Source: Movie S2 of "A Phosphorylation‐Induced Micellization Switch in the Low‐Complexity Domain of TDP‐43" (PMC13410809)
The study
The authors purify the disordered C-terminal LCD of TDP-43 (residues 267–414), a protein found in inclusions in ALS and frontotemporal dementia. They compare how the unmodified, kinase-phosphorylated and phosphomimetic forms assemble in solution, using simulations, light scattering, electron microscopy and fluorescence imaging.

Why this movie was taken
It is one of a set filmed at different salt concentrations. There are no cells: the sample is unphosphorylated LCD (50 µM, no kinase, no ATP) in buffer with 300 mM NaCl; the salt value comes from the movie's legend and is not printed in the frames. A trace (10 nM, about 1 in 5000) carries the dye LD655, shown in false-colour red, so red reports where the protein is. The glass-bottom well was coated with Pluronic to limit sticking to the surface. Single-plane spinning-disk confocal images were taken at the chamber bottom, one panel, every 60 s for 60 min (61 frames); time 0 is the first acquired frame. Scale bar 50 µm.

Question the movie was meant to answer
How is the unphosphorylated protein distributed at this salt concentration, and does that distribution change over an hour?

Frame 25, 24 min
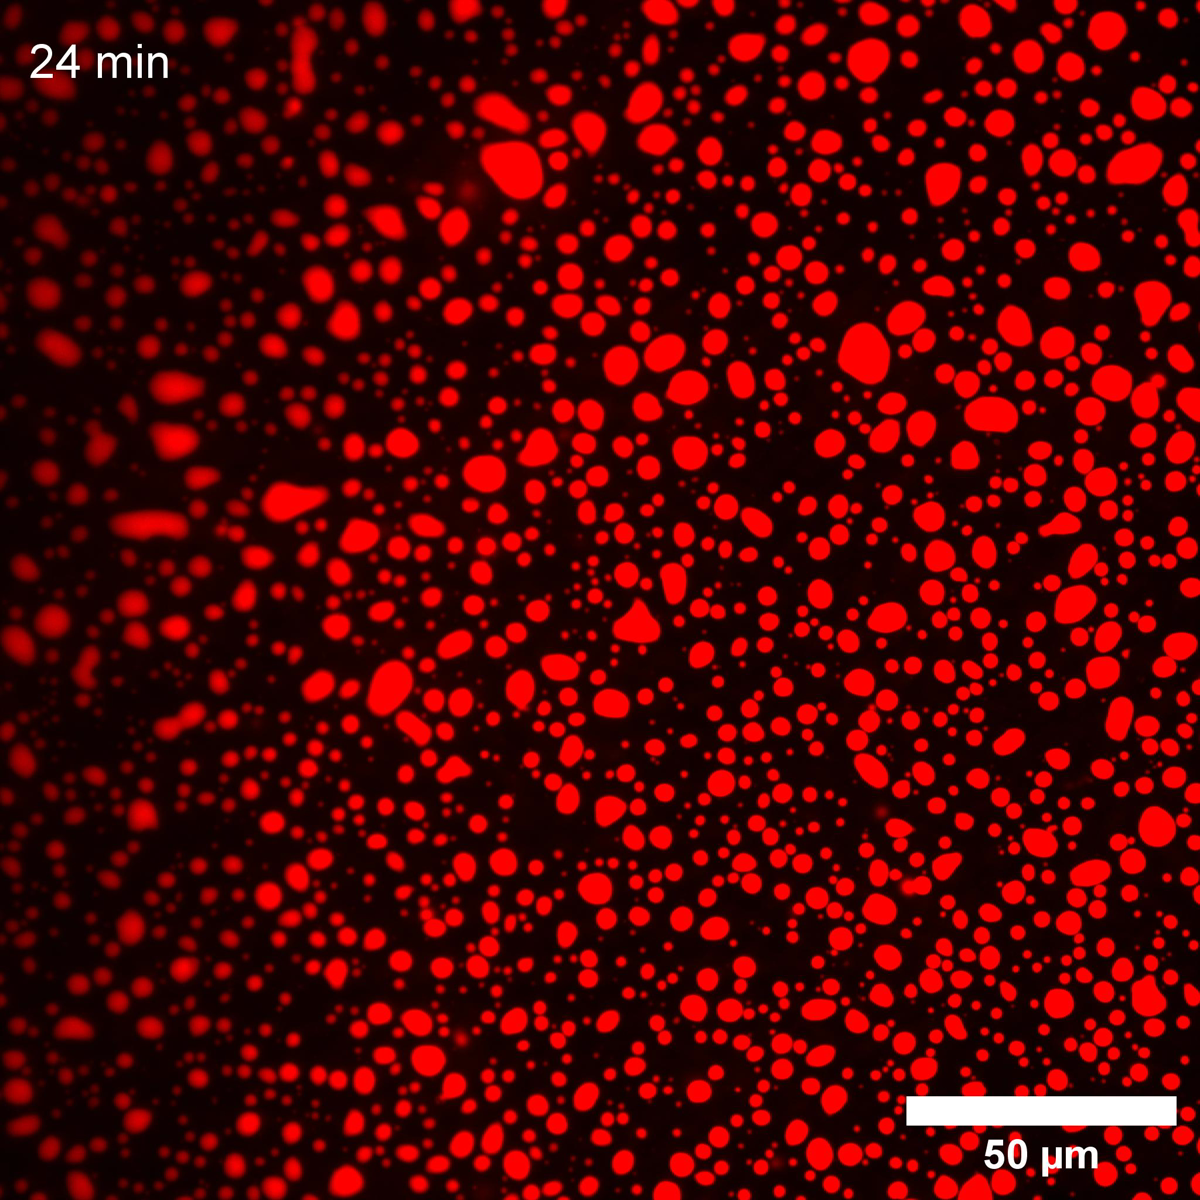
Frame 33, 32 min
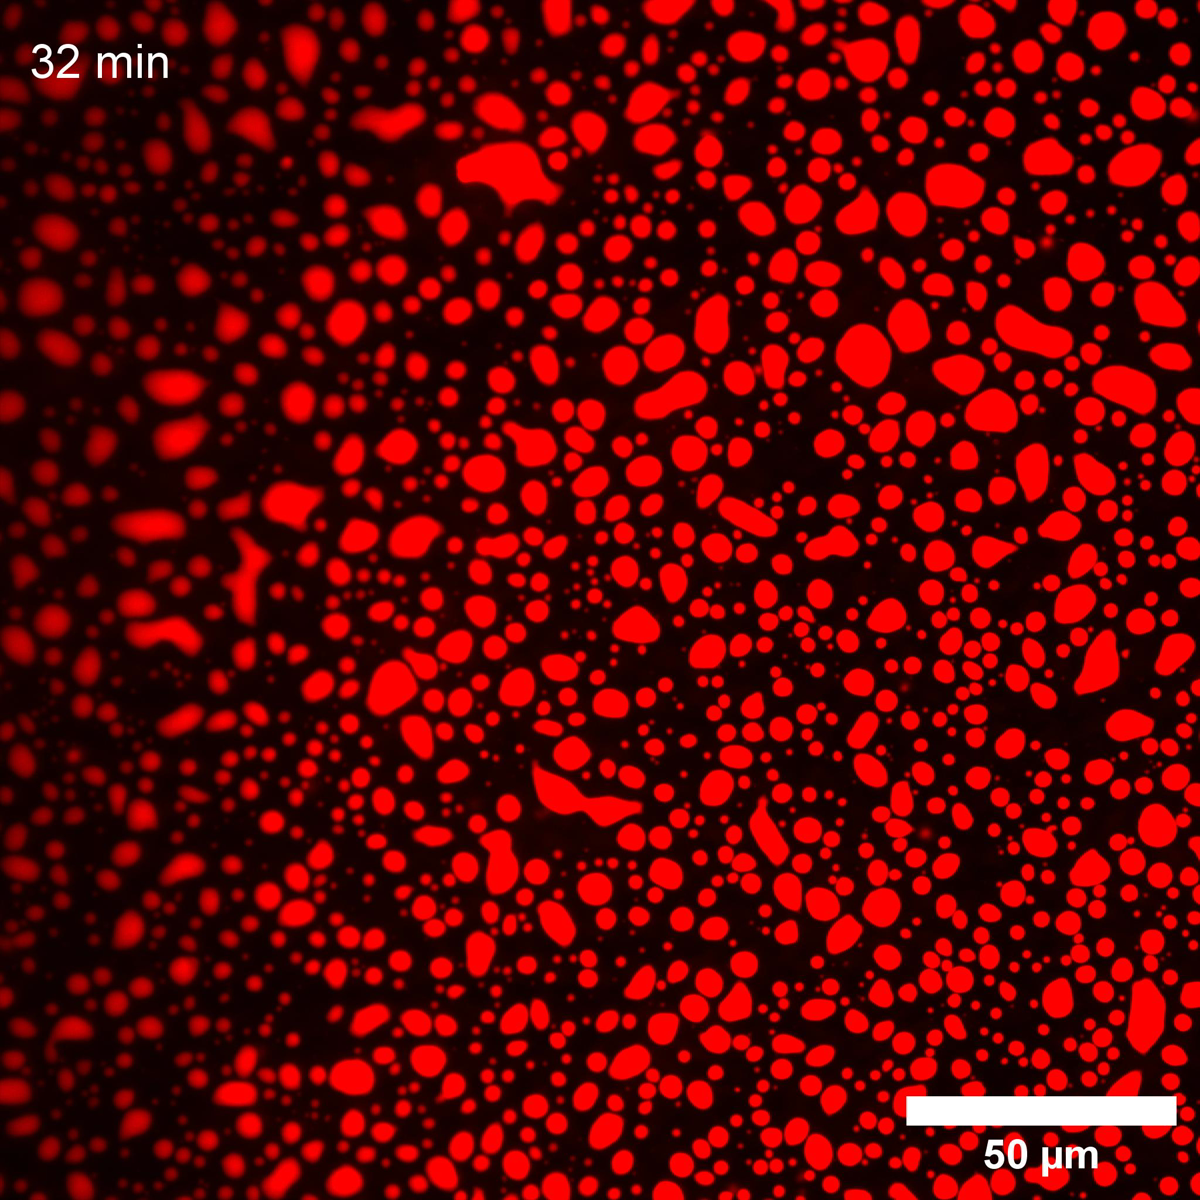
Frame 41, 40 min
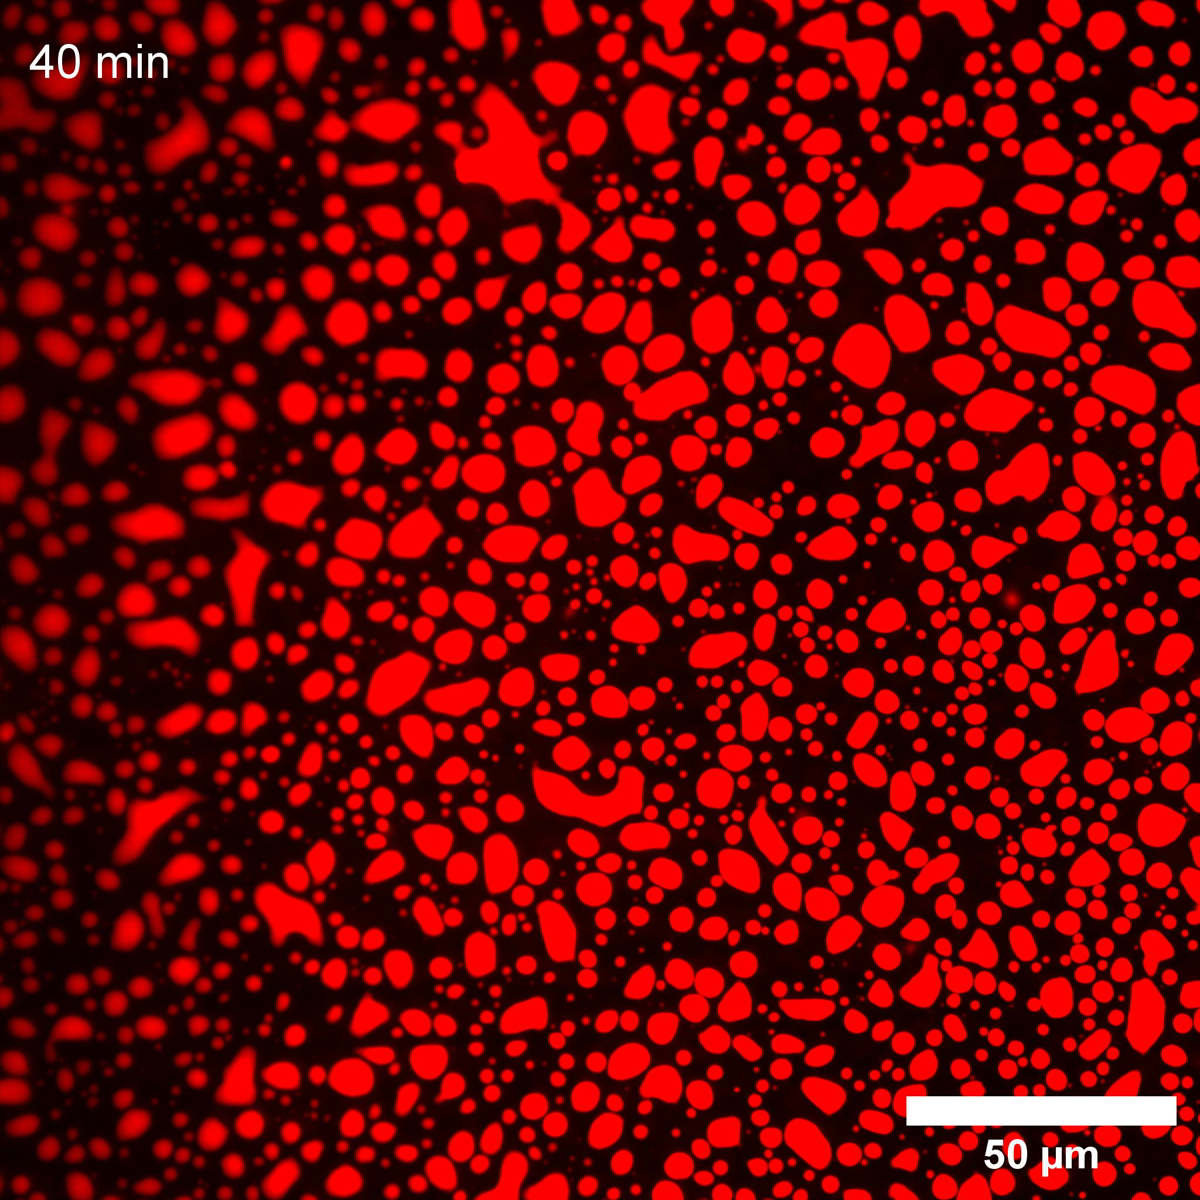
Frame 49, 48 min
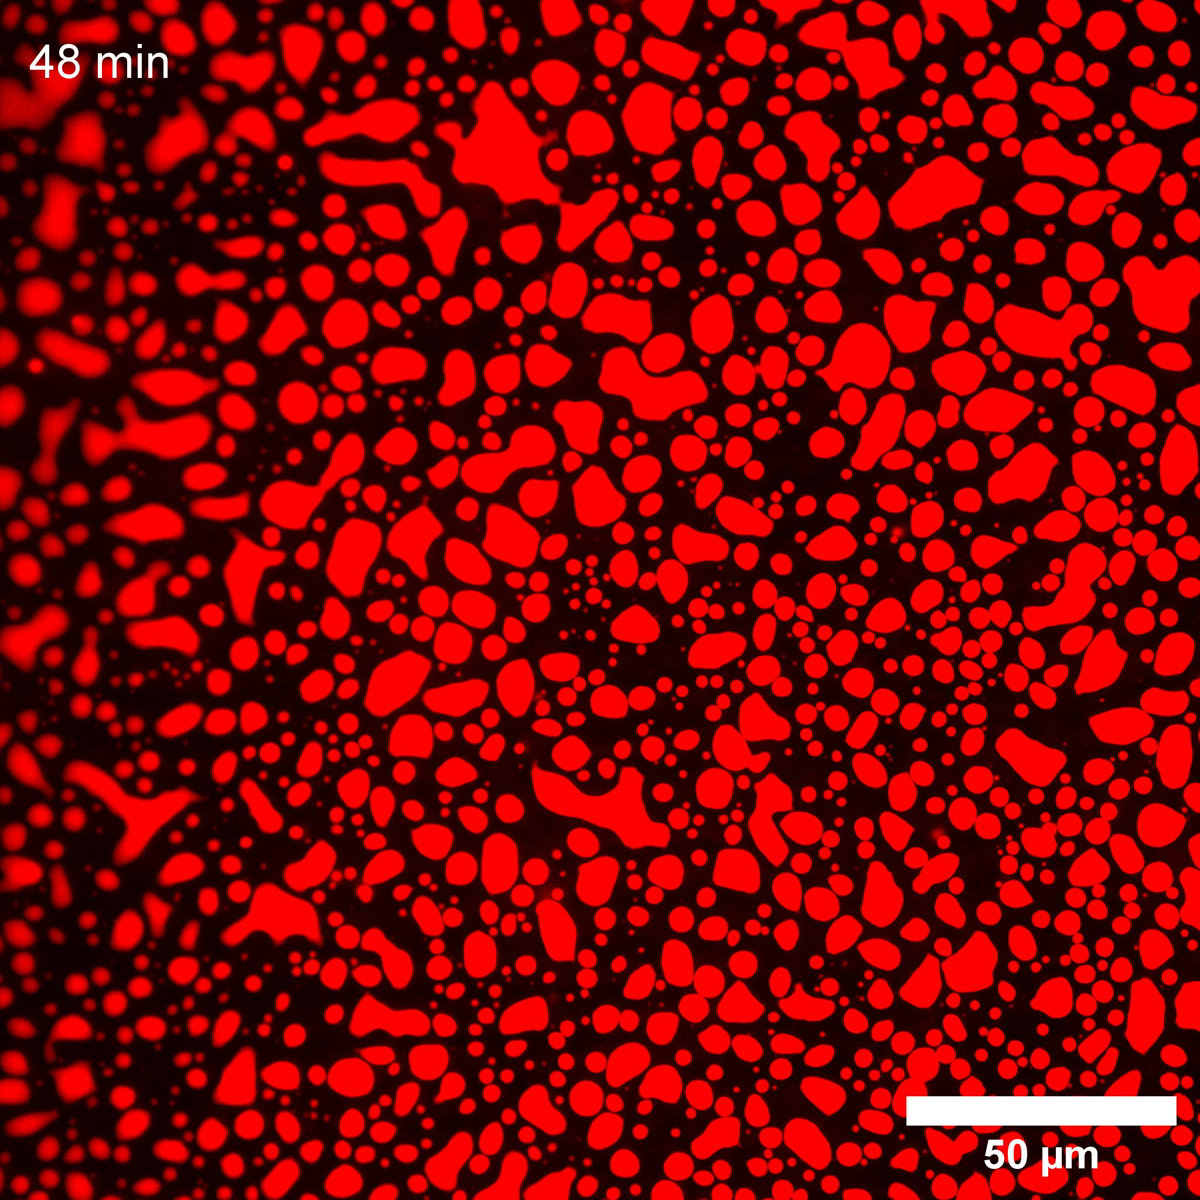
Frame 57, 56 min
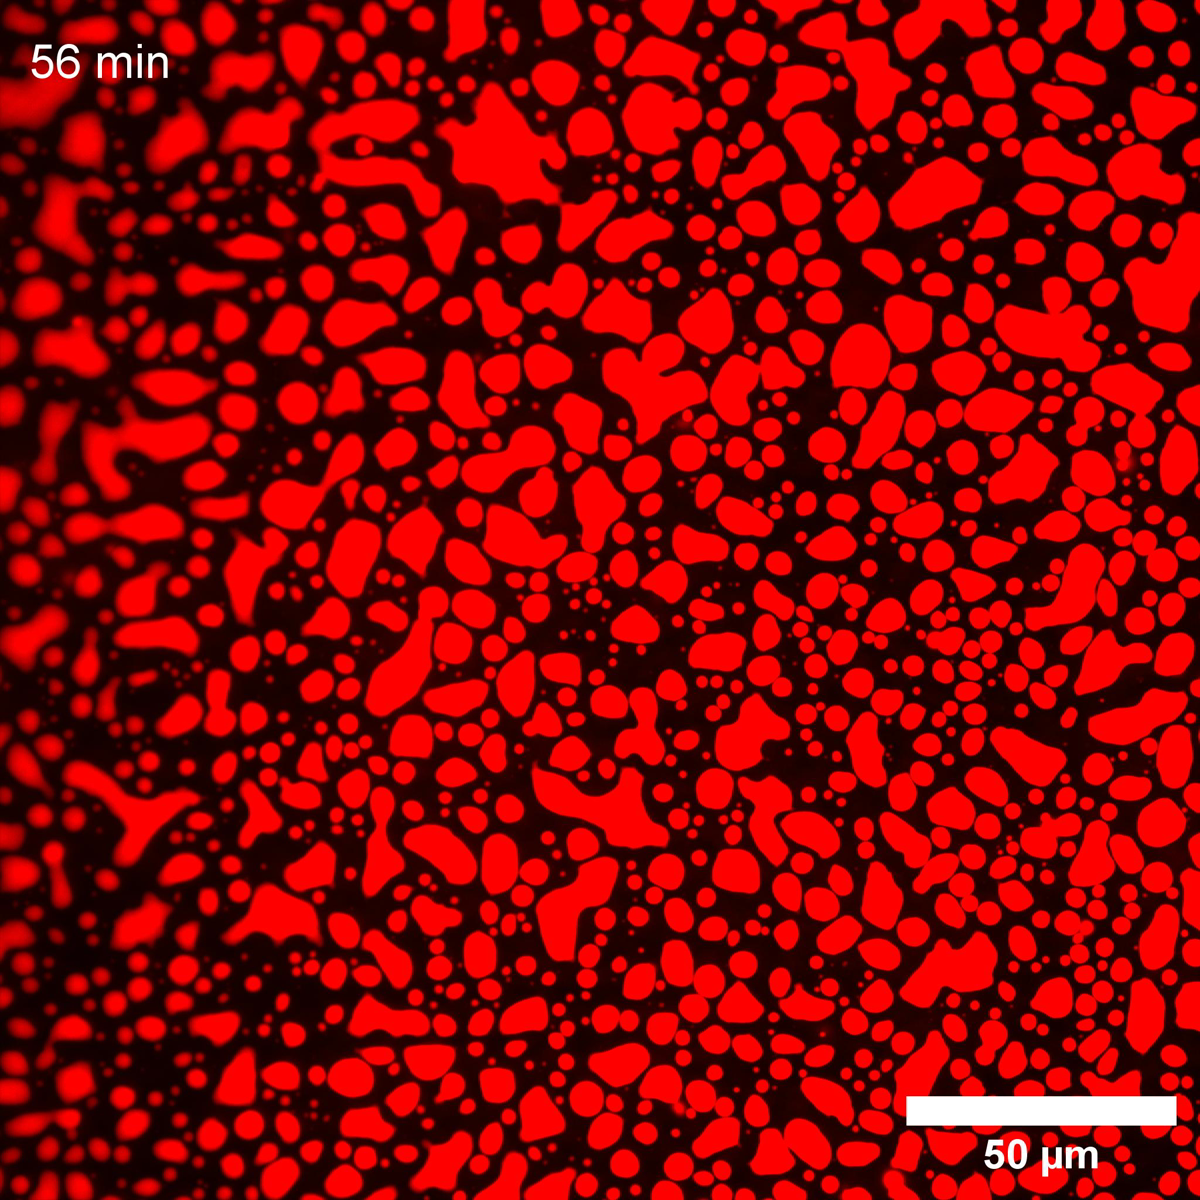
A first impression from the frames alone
Condensate cover keeps climbing after arrivals in open gaps have become rare. The notes give cover rising from about 30% at 24 min to nearly 60% at 60 min, while new droplets in open gaps fall to about one a minute by 48 min. Fusion of domes at fixed volume and contact angle should shrink the total footprint, so extra footprint must come from elsewhere. Candidates are landings hidden on top of existing bodies, uptake from solution, spreading through falling contact angle, pinned footprints that stay large after fusion, or saturated edges blooming. Each implies a different state of the protein, and the notes do not close this budget.

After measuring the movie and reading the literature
Settling droplets keep covering the chamber floor
Protein covers more and more of the chamber floor mainly, it seems, because droplets keep falling from the solution; as open floor runs out they land on or against droplets already there, so few are seen landing in gaps.

The observation is right for this field. On the in-focus floor, cover climbs from 28% at 24 min to 54% at 60 min, at all three thresholds tried. New droplets in open gaps fall from about 19 to 1.7 per minute and supply only about 3 of 24 late points.

Gap arrivals are a poor measure of supply, because the gaps are vanishing: floor more than 6 px from any body shrinks from 75% to 15%. Falling droplets increasingly hit something. Most late gain is in local bulges. Of 297 sizeable bulges on a single body, 274 enlarged that body and only 21 were mostly matched by loss elsewhere on it. No visible neighbour supplied that area. Crops show a new or hazy disc arriving in roughly half of 24 such events, by my unblinded reading. The automatic haze test is weaker: 25% of 595 events against 8% of random sites. For the rest, landing is inferred.

Explanations acting everywhere at once fare badly. Edges away from events move +0.15, +0.34 and -0.01 px in the three late windows, while the same measure finds 2.1 px in the first 12 min. The remainder follows focus. Blooming, spreading and sideways uptake are minor after 24 min.

Fusion is less clear. Pairs keep a median 1.04-1.12 of summed area where equal-angle domes predict 0.82-0.84, but some shrink later, and landings often accompany fusion. Pinning may help; it is untested in isolation.

The full budget stays open. Correcting for accessible floor gives about 21 delivered points against 26.6 measured, yet 10 to 50 under other exclusion distances. A constant-rate simulation reproduces the climb but a gentler fall in gap arrivals than seen, so the landing rate may truly decline. The bulges of at least 90 px sum to about 15 net points; smaller ones were not classified.

At 500 mM NaCl the pattern repeats, with 187 of 200 single-body bulges adding area, and the gain slows as arrivals dry up. At 150 mM cover plateaus and then falls under uneven focus, so it does not support the finding. The phosphorylated movie has no droplets.

The paper reports coalescence and partial sedimentation without image quantification; its Figure 3d could not be opened. Nearest opened work measured oil droplets depositing and coalescing on a membrane. This is ordinary settling onto a crowding floor: growth there reflects delivery from above as well as coalescence. Z-stacks and removal of suspended droplets would test it.

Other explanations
1. Blooming, rising haze, focus: present but small after 24 min. Event-free edges move 0.5 px in total, about 3 of 26 points; same climb at three thresholds. Main cause: under 5%. It matters more in the first 12 min (2.1 px). 
2. Uptake from solution or spreading by falling contact angle: should move all edges steadily; 59% of boundary stays within 0.5 px over the last 12 min. Main cause: under 5%. Uptake that only raises height is not excluded. 
3. Pinned footprints or bridging after fusion: a likely helper, perhaps 10% as main cause. For: after 24 min two-body fusions keep a median 1.04-1.12 of summed area within a minute and 1.05-1.15 at 6 min, against 0.82-0.84 for equal-angle domes. Against universal pinning: lower quartile at 6 min after frame 36 is 0.875 (300 mM) and 0.70 (500 mM), so some shrink as liquid domes should. It cannot explain the single-body bulges; up to the 7.0 points on 308 multi-body bulges could include it. 
4. Lateral drift into view: excluded.

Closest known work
PMC6949896 (opened, passages) is nearest: confocal oil-droplet deposition with thresholded fractional coverage and coalescence on a membrane. Same kind of process; differs in liquid, surface and pressure-driven flow. Left as new: only an event count for TDP-43 LCD droplets on a Pluronic floor. 
PMC13410809 (opened, passages): source; names coalescence and partial sedimentation. 
PMC11145189 (opened, passages): Pluronic F127 on hydrophobic glass limits condensate wetting. 
PMC12291466 (opened, passages): contact-free size growth of PopZ condensates, not floor cover. 
PMC8109789 (opened, passages): same domain, droplets and clumps, no floor kinetics seen. 
PMC8924231 (abstract only): maturation versus coalescence sets shape.

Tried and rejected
Brightness as mass: saturated. Uniform creep: edges static late, with early windows as positive control. Gap arrivals as total supply: biased by lost open floor. A single landing rate: depends several-fold on the exclusion distance. My earlier statement that about 11 points go to single bodies came from outline overlap that includes rims and small steps; the stricter bulge count gives 6.1. First rim script gave no output, rerun reduced. S1: at threshold 90 net cover is -0.9 and -1.7 in the last two windows despite 35 gap arrivals, a measurement against a simple landings-raise-cover rule, though focus worsens there.

